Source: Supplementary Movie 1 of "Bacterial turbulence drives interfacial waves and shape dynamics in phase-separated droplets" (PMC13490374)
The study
The authors mix polyethylene glycol (PEG), dextran and motile E. coli (strain BW25113). PEG and dextran separate into two liquids, giving dextran-rich droplets in a PEG-rich surrounding; the added bacteria are inside the droplets. The authors test how bacterial motion affects the droplets, using experiments, simulations and theory.

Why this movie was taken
It compares whole samples at three bacterial densities. Three 3D confocal views are stacked: top, no bacteria (control); middle, low bacterial density (bacteria 21 ± 4% of droplet volume); bottom, high bacterial density (34 ± 3%). Grey/white is fluorescein-labelled dextran and marks the dextran-rich phase; the bacteria are not separately labelled. Each white outlined box is 330 × 330 × 200 µm; coarsening samples were held in sealed glass chambers 200 µm high. The printed clock runs from 0.0 to 34.5 min; the interval between time points is not stated. Scale bar 100 µm.

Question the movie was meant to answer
How do the size, number, shape and position of the dextran-rich droplets change over time, and does this differ between the three bacterial densities?

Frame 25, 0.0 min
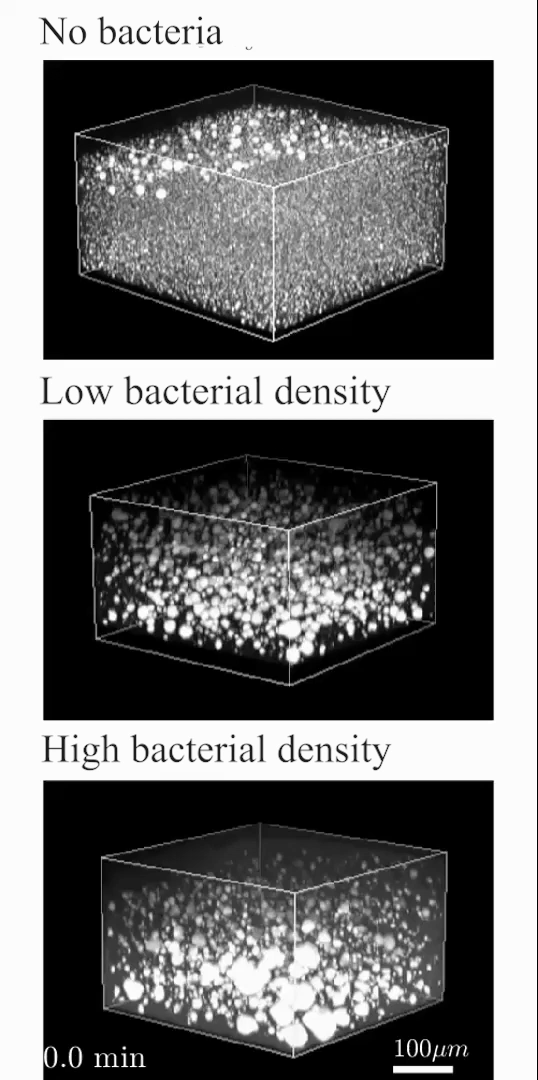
The two polymers, PEG and dextran, have separated into dextran-rich droplets suspended in a PEG-rich liquid, with E. coli confined inside the droplets in the lower two samples. Without cells, such an emulsion coarsens because droplets that meet by Brownian motion or settling fuse, which reduces interfacial area; the denser dextran-rich phase normally sinks. The interfacial tension of PEG–dextran mixtures is very low, about 1–100 µN/m (PMC6465328), so E. coli, swimming by rotating their flagella, could plausibly deform a droplet from within or set it moving, as they deform lipid vesicles that enclose them (PMC9407364). The experiment asks whether this activity changes how droplets meet, merge and settle.

At clock zero the control is still a fine emulsion, with droplets of only a few micrometres filling nearly the whole depth and some of roughly 10–15 µm still near the top, where they have had little time to sink. The low-density sample already has distinct droplets of about 10–20 µm. The high-density sample has the largest, some about 45 µm across (sizes are scaled to the 330 µm box), crowded low in the chamber among many small ones. The bacterial samples therefore start coarser, perhaps through faster early fusion, although differences in mixing or delay before imaging could contribute. Their fainter upper droplets may partly reflect signal loss with depth, so brightness alone does not prove settling.

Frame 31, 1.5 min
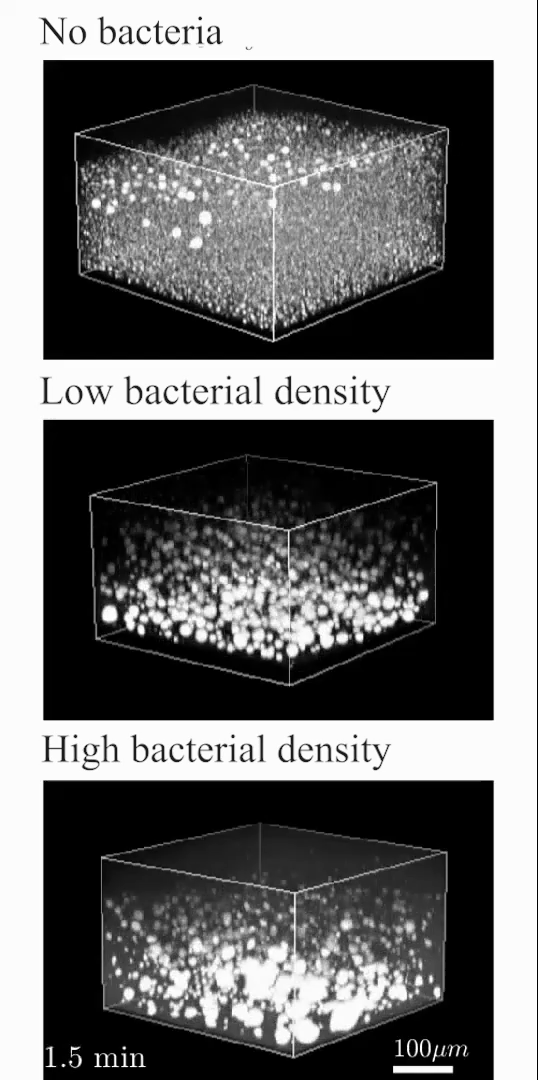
Gravity is now sorting the dextran-rich droplets by size. In the control, the larger droplets leave the top and fall through the fine emulsion, the lead ones dropping roughly 60–65 µm in 1.5 min, while the micrometre-sized droplets still fill most of the depth. This fits Stokes settling, in which speed rises with radius squared. The falling control droplets also share a sideways drift of roughly 20–45 µm, so residual flow in the chamber is carrying them; sideways motion this early does not need bacteria.

Both bacterial samples empty from the top and pack more dextran-rich droplets low in the chamber. Fixed signal loss with depth would not produce this progressive clearing, so settling is now better supported. In the low-density sample, fewer very small droplets remain, and many of the larger ones are now about 12–18 µm, consistent with fusion. The high-density sample keeps the largest droplets, crowded into irregular clusters near the floor. Swimming E. coli may be deforming them, but overlap in projection or unfinished fusion could look the same. So much shifts between half-minute views that individual mergers cannot be followed.

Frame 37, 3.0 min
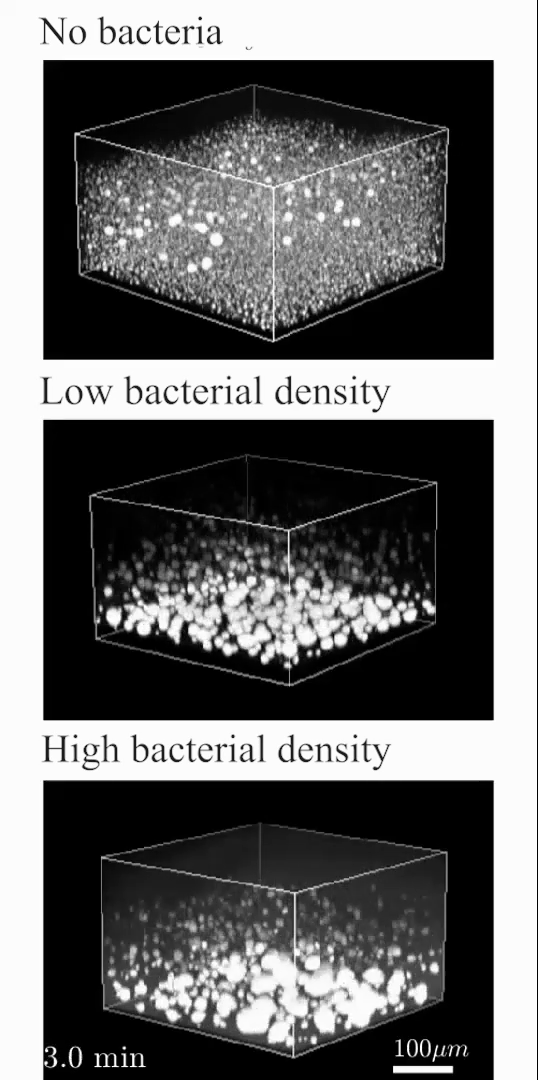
Sedimentation is now feeding coarsening in the bacterial samples: as dextran-rich droplets sink, they crowd low in the chamber, where contacts become frequent and fusion more likely. In the low-density sample, the upper half keeps thinning while the lower layer becomes a dense bed, with many droplets of about 13–20 µm and fewer small ones between them. In the high-density sample, the largest reach roughly 45–50 µm, and small droplets above them are scarcer. Lobed outlines persist there; stirring by E. coli could contribute, but overlap and unfinished fusion still cannot be excluded.

The control still holds micrometre-sized droplets through most of its depth, though their texture looks slightly coarser. Several of its larger droplets fall steadily, by about 30–45 µm in 1.5 min, whereas the biggest leaders slow almost to a stop. Since larger droplets should sink faster in open fluid, the leaders have probably reached the floor, although the oblique view hides their exact depth.

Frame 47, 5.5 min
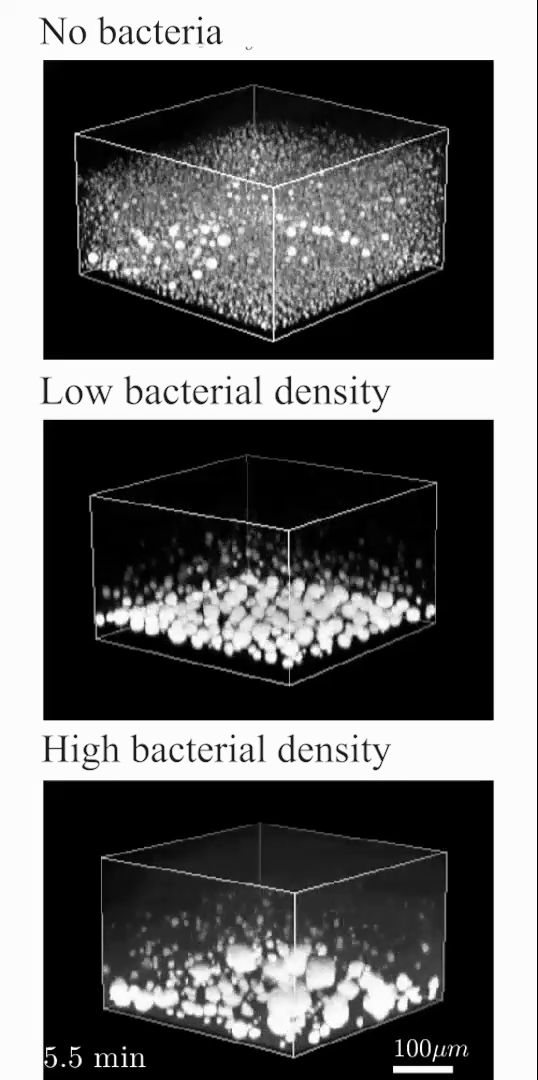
The dextran-rich droplets in both bacterial samples are now coarsening mainly near the floor, with ever fewer arriving from above. In the low-density sample, the upper half is nearly empty and the bed has thinned to a flatter layer, many of its droplets about 15–20 µm with fewer small ones between them, so sinking and fusion both continue.

In the high-density sample, fewer, larger bodies of roughly 50 µm stand among the remaining small droplets, with wider gaps. Their outlines alternate between elongated, lobed and blocky every half minute instead of steadily rounding up. This strengthens the case for swimming E. coli pushing against a weak interface, although successive mergers and overlap could also contribute, and single droplets cannot be followed reliably.

The control's fine emulsion persists through most of the depth but is itself sinking slowly: its upper edge now lies roughly 40 µm below where it began. Its larger droplets stay near-spherical; many have come to rest, probably on the floor, and those still falling descend more slowly than the early leaders did.

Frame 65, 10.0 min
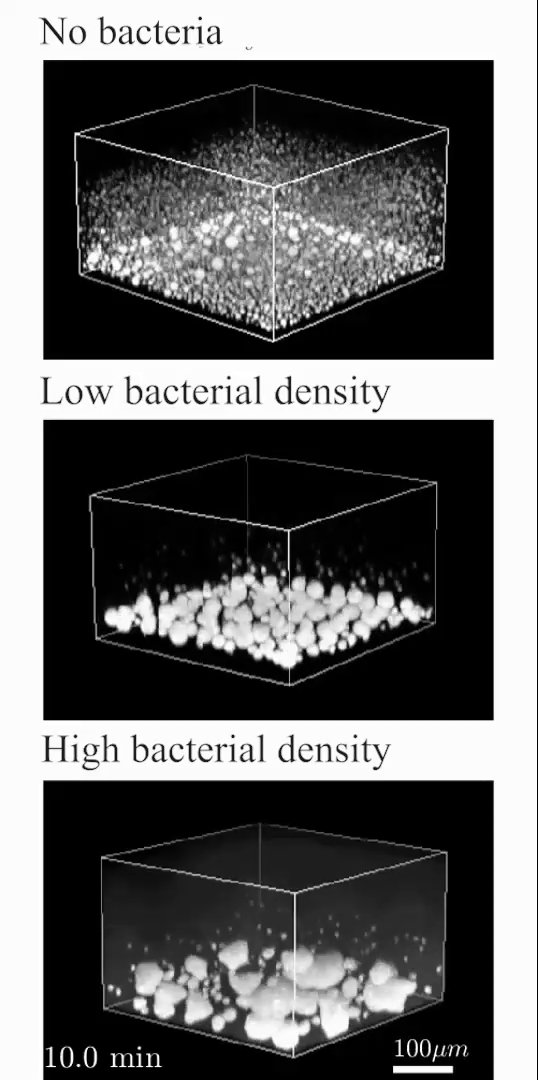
Coarsening is now diverging at the floor. In the high-density sample, dextran-rich droplets keep combining into fewer, broader bodies, the larger ones roughly 65–75 µm across with a wider overlapping mass at the centre, while small droplets suspended above them become scarce; many small ones still lie between the large bodies. The large bodies still have lobed, changing outlines after several more minutes. Since surface tension alone should round up a finished merger, continual pushing by swimming E. coli seems more likely, though ongoing fusion and overlap remain possible.

The low-density bed changes more slowly: its larger droplets reach about 16–22 µm and many stay rounded and distinct despite close packing. Contact therefore does not guarantee quick fusion, perhaps because the PEG-rich film between droplets drains slowly. Stronger bacterial agitation might help break such films, but these views cannot show that.

In the control, the fine emulsion keeps sinking, its upper edge now roughly 75 µm below its starting level, leaving a thinner upper zone and coarser droplets below. Its larger droplets, about 15–20 µm, now line the floor's far edges, supporting the earlier inference that the leaders had landed.

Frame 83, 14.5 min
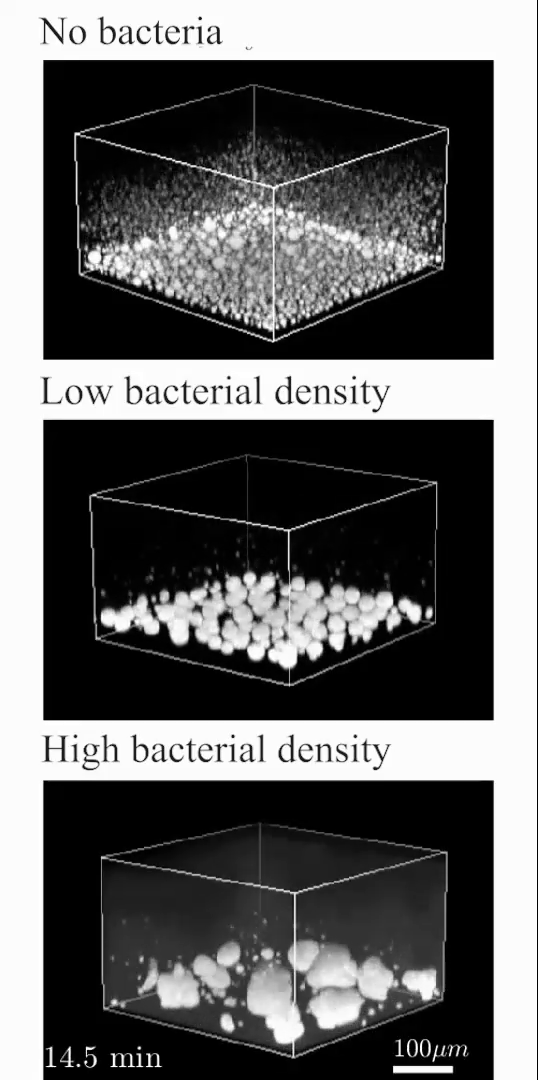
Swimming E. coli seem to be keeping the large dextran-rich bodies in the high-density sample mobile and misshapen. One body toward the back draws up into a peak at 12.0 min, rounds at 12.5 min, peaks again at 13.0 min and is flat-topped by 13.5 min, and its neighbours shift position within half a minute or so. A relaxing merger should round up steadily, so this come-and-go shape favours pushing from inside, though changing overlap could mimic it. Bodies that looked joined at 10 min now partly resolve as separate, so some of the broad bodies I described were probably touching or overlapping rather than fused. The largest are about 60–75 µm. Bare floor widens between them as they gather, yet the small droplets there are about as numerous as at 10 min, so the large bodies are not visibly sweeping them up.

The low-density droplets have become rounder and more even, the larger ones about 17–23 µm, in a near-single layer with slightly more gaps; fusion continues slowly.

The control's fine emulsion keeps sinking, clearing the top and packing the floor with mostly 8–15 µm droplets. These remain smaller despite crowding, so contact alone does not explain the bacterial samples' larger size, although their coarser start also matters.

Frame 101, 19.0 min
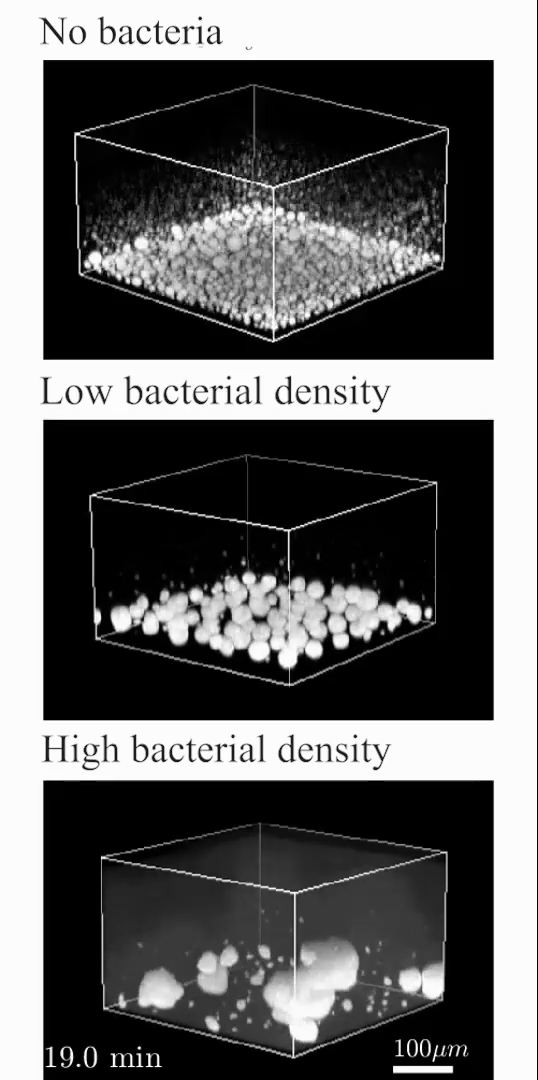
Coarsening in the high-density sample now advances by whole large bodies coming together. Between about 15 and 17.5 min, several dextran-rich bodies that had stood apart draw into a cluster, two of them joining toward the back by 15.5 min and another sliding in from the side by 16.5 min, until a rear and a front lobe, each about 90 µm across, overlap and open floor is left where the bodies had been. Such sideways gathering is not explained by sinking alone, and control droplets that have settled stay put. Swimming E. coli probably push the bodies into contact and help them fuse, though some joins, especially toward the front, may still be overlap. The rear lobe is blocky at 17.5 min, carries a corner-like horn at 18 min and is smoother by 19 min, so surface tension and bacterial pushing seem to be competing.

Many small droplets remain scattered on the newly exposed floor; perhaps they hold too few swimmers to move far and rarely meet a large body.

The low-density droplets stay round, the larger ones about 20–26 µm, with slightly wider gaps, consistent with slow fusion. In the control, the fine emulsion keeps settling onto a crowded bed of roughly 8–15 µm droplets.

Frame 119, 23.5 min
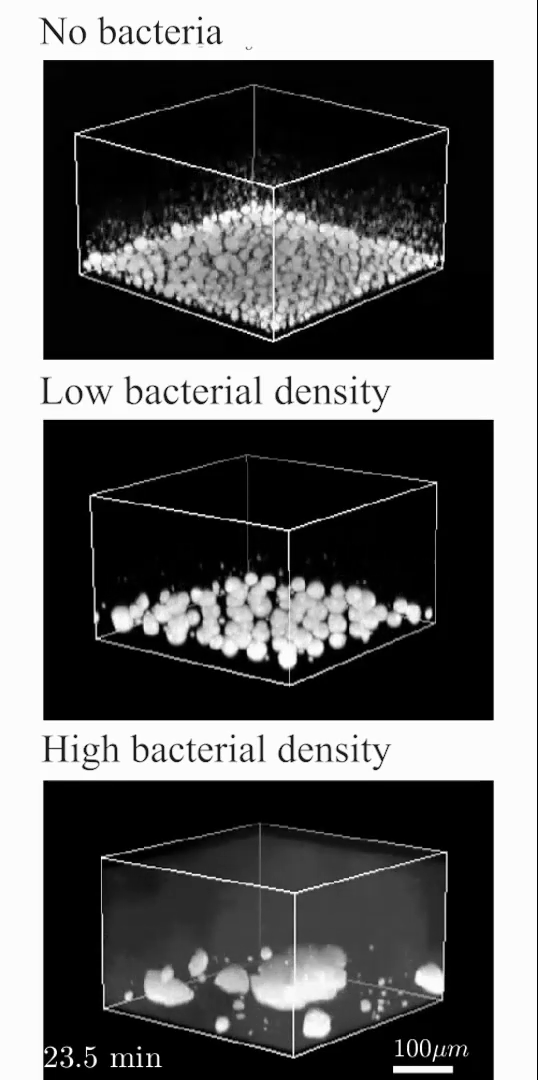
In the high-density sample, swimming E. coli are probably both reshaping the dextran-rich bodies and driving them together. Two droplets at the chamber's side, still distinct at 19.5 min, appear as one larger body at 20.0 min, so contact there seems to lead to fusion within half a minute, although the edge of the imaged volume cuts them. Another body stretches a pointed arm toward its neighbours at 19.5 min, then is compact again by 20.0–20.5 min. The central mass rises to a blunt peak at 21 min, then spreads by 23.5 min into a broad, flattened body roughly 130 µm across. Such reversals fit fluctuating internal pushing better than steady capillary relaxation. The front lobe now stands apart as a droplet, so its earlier join was probably contact or overlap.

The low-density layer barely changes, its droplets remaining round, the larger ones 20–26 µm. That does not mean its bacteria are idle: in the authors' close-up recordings, low-density droplets of 30–40 µm or more carry swirling internal flows yet flicker only between round and slightly oval, which would not show at this scale.

In the control, the fine emulsion keeps settling, and floor droplets have coarsened slowly to about 10–18 µm; their sudden sharpening at 22.5 min comes from video compression rather than a burst of fusion.

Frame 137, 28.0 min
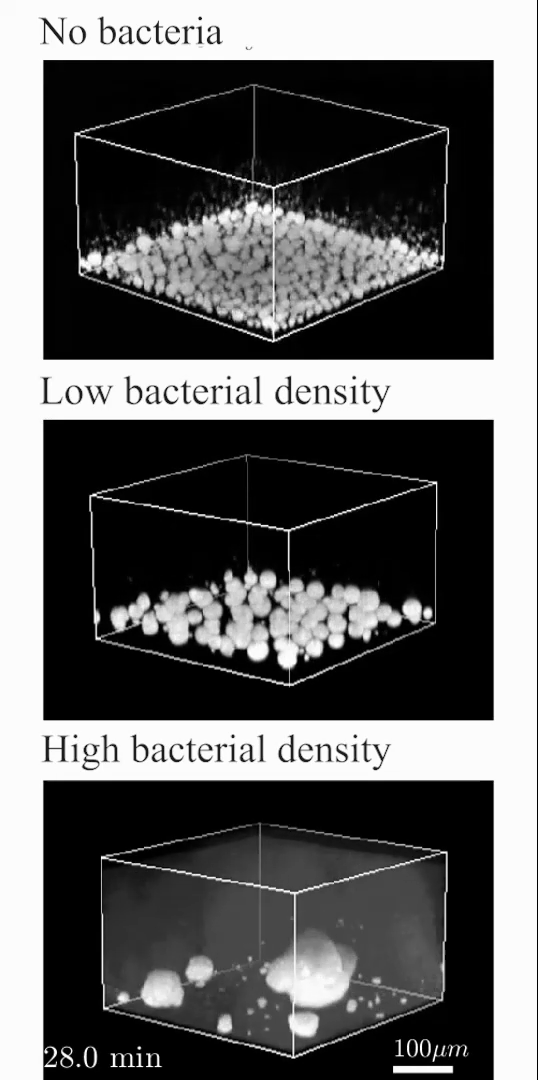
The high-density sample continues to coarsen by fusion of whole droplets. Three dextran-rich bodies stand close together at the side of the chamber by 26.5 min; by 27.0 min only two outlines remain, one of them elongated, and this has rounded to about 55 µm by 28.0 min. Two of the three have probably fused, but which pair is uncertain, because the rounded body looks no larger than before. Surface tension, or a fall in pushing, can therefore round a droplet of this size within about a minute; the main mass, some two to three times wider, should relax more slowly, so its shape alone cannot exclude unfinished fusion. But that mass contracts by 25.0 min, lengthens to about 150 µm at 26.5 min, and at 27.5 min raises a tall lobe above a long, flat base before drawing together again by 28.0 min. Such reversals fit collective pushing by swimming E. coli, although motion during each 3D scan may exaggerate its shape. A droplet at the opposite side moves in and out of view, so not every loss is a fusion.

Fusion also continues in the low-density sample: two touching droplets near the far corner become one larger, round droplet between 23.5 and 24.0 min. The others stay round and nearly in place. The control's remaining emulsion keeps thinning above its crowded floor layer, which coarsens only slightly.

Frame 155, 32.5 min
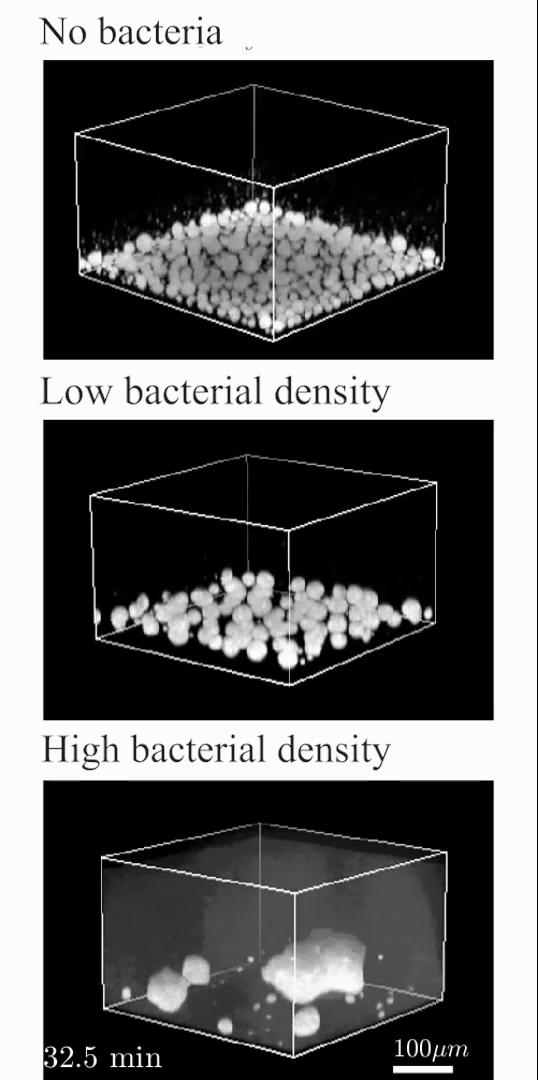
Swimming E. coli probably continue to drive large, reversible shape changes in the main dextran-rich body, while contact between droplets does not always lead to fusion. The body rises to a peak at 28.5 min, spreads with an uneven outline by 30.0 min, lengthens to about 165 µm, some 1.3 to 1.4 times its 28.0-min width, by 31.5 min, then shortens into an angular block by 32.5 min. No obvious large merger precedes each change, which favours repeated internal pushing over fusion followed by relaxation, although scan distortion remains possible.

Two side droplets press together at 29.5–30.0 min, part at 30.5 min, meet again at 31.0–31.5 min, part at 32.0 min and touch once more at 32.5 min. Touching therefore does not commit them to fuse: a PEG-rich film probably survives each brief contact, and the same pushing that brings the droplets together may pull them apart before it drains, though one passing behind the other could also hide a gap.

The low-density droplets stay round with only small rearrangements. On the control floor, some outlines now look joined and the gaps between them clearer, consistent with slow passive fusion as the last fine emulsion settles.

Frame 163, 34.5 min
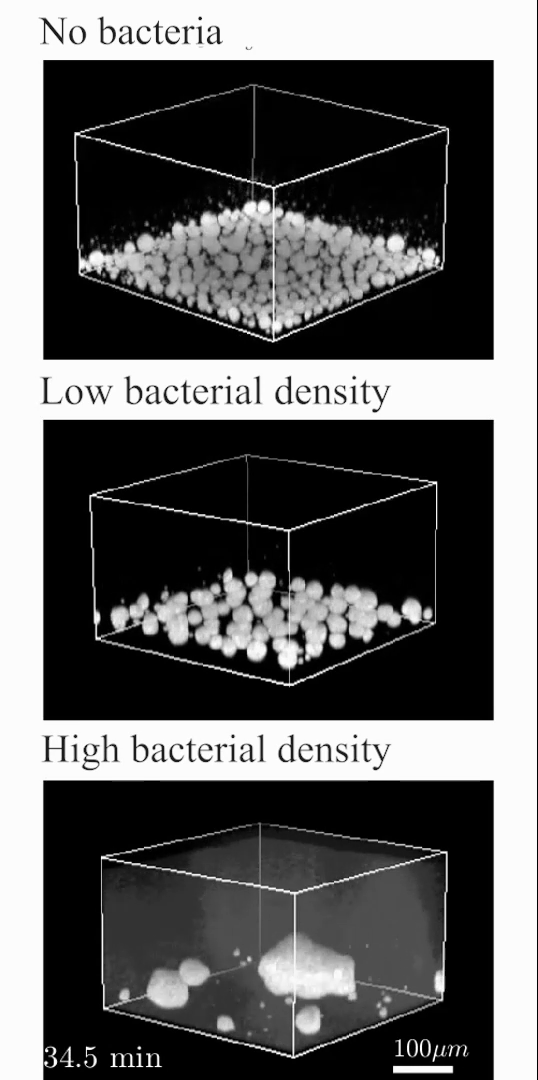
Swimming E. coli probably keep the main dextran-rich body from settling into a resting shape. It draws out a pointed foot at 33.0 min, stands tall and blocky at 33.5 min, sinks by about a fifth into a smoother dome at 34.0 min, then widens slightly to about 130 µm with one blunt end. Gravity could flatten so large a droplet against a weak interface, but would not repeatedly raise and lower it; scan distortion may still exaggerate the changes.

The two side droplets are apart at 33.0 min and press together again from 33.5 min without merging, so their contact is still reversible. A droplet at the chamber's edge, out of view at 32.5 and 33.0 min, is back by 33.5 min, showing that whole droplets still move sideways.

The other samples hardly change. The control ends as a crowded floor layer of roughly 12–22 µm droplets, and the low-density sample with rounded droplets, the larger ones about 20–27 µm. Coarsening and distortion are therefore greatest at high bacterial density, although the different starting sizes and the lack of a non-motile control here leave motility's exact share unproven.

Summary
Dextran-rich droplets sink through the PEG-rich liquid and fuse, lowering interfacial area; swimming E. coli probably add pushing from inside. At 0.0 min the bacterial samples were already coarser than the control's micrometre-scale emulsion. By 5.5 min both had largely emptied their upper halves, and crowding near the floor favoured fusion. The low-density droplets became a near-single layer by 14.5 min and stayed round, the larger ones reaching about 20–27 µm, with occasional fusion (one pair at 24.0 min). The high-density droplets combined into lobed bodies of about 60–75 µm by 14.5 min. Several gathered sideways between 15 and 17.5 min, and the main body varied between about 110 and 165 µm in length. From about 12 min some of these bodies, and later the main one, rose, spread and lengthened repeatedly, which fits fluctuating bacterial pushing better than steady capillary relaxation. The control's larger droplets fell first; its fine emulsion sank more slowly from the start, into a crowded floor layer of about 12–22 µm droplets. Sizes are scaled to the 330 µm box; the printed bar would make them about a quarter larger.

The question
The movie answers the descriptive question clearly, but the role of motility only partly. At every density, droplets sank and grew, and the larger ones became fewer as they fused in the bacterial samples. By 34.5 min the control had many small, mostly rounded floor droplets; low density had fewer, larger, round, nearly stationary ones; high density had few large bodies, irregular and moving sideways, among scattered small droplets. Two high-density side droplets touched and parted repeatedly from 29.5 min without fusing, so motion can also separate droplets. The frames at 0.0, 14.5 and 34.5 min show the outcome best, and 28.0 to 34.5 min shows the shape changes. Unequal starting sizes, droplets leaving view, possible scan distortion and no non-motile control prevent assigning the differences to swimming alone. One sample per density also leaves reproducibility untested.

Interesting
First, strong deformation appears at 34% but not visibly at 21%. The low-density bacteria are not idle: the authors' close-up recordings show swirling collective flows inside low-density droplets, whose outlines flicker only between round and slightly oval. So the threshold is probably not for collective motion itself but for stress large enough to overcome interfacial tension, or for a droplet large enough to bend. Confidence is moderate; size-matched droplets across a density series, with non-motile mutants, would separate these.

Second, small droplets persist beside the giant body to 34.5 min, about as numerous as at 5.5 min. They may hold too few swimmers to move, or be held apart by PEG-rich films. Confidence is high in their persistence, low in the cause; fluorescent bacteria would show cell number and motion per droplet.

Third, the main body still changes shape at 34.5 min in a sealed chamber. Dense respiring E. coli should soon exhaust local oxygen, so anaerobic metabolism might be sustaining the flagellar motors, perhaps by fermenting sugar if any is present. Confidence is low, because neither cells nor oxygen is visible; tracking swimming with an oxygen sensor, with and without glucose, would test it.

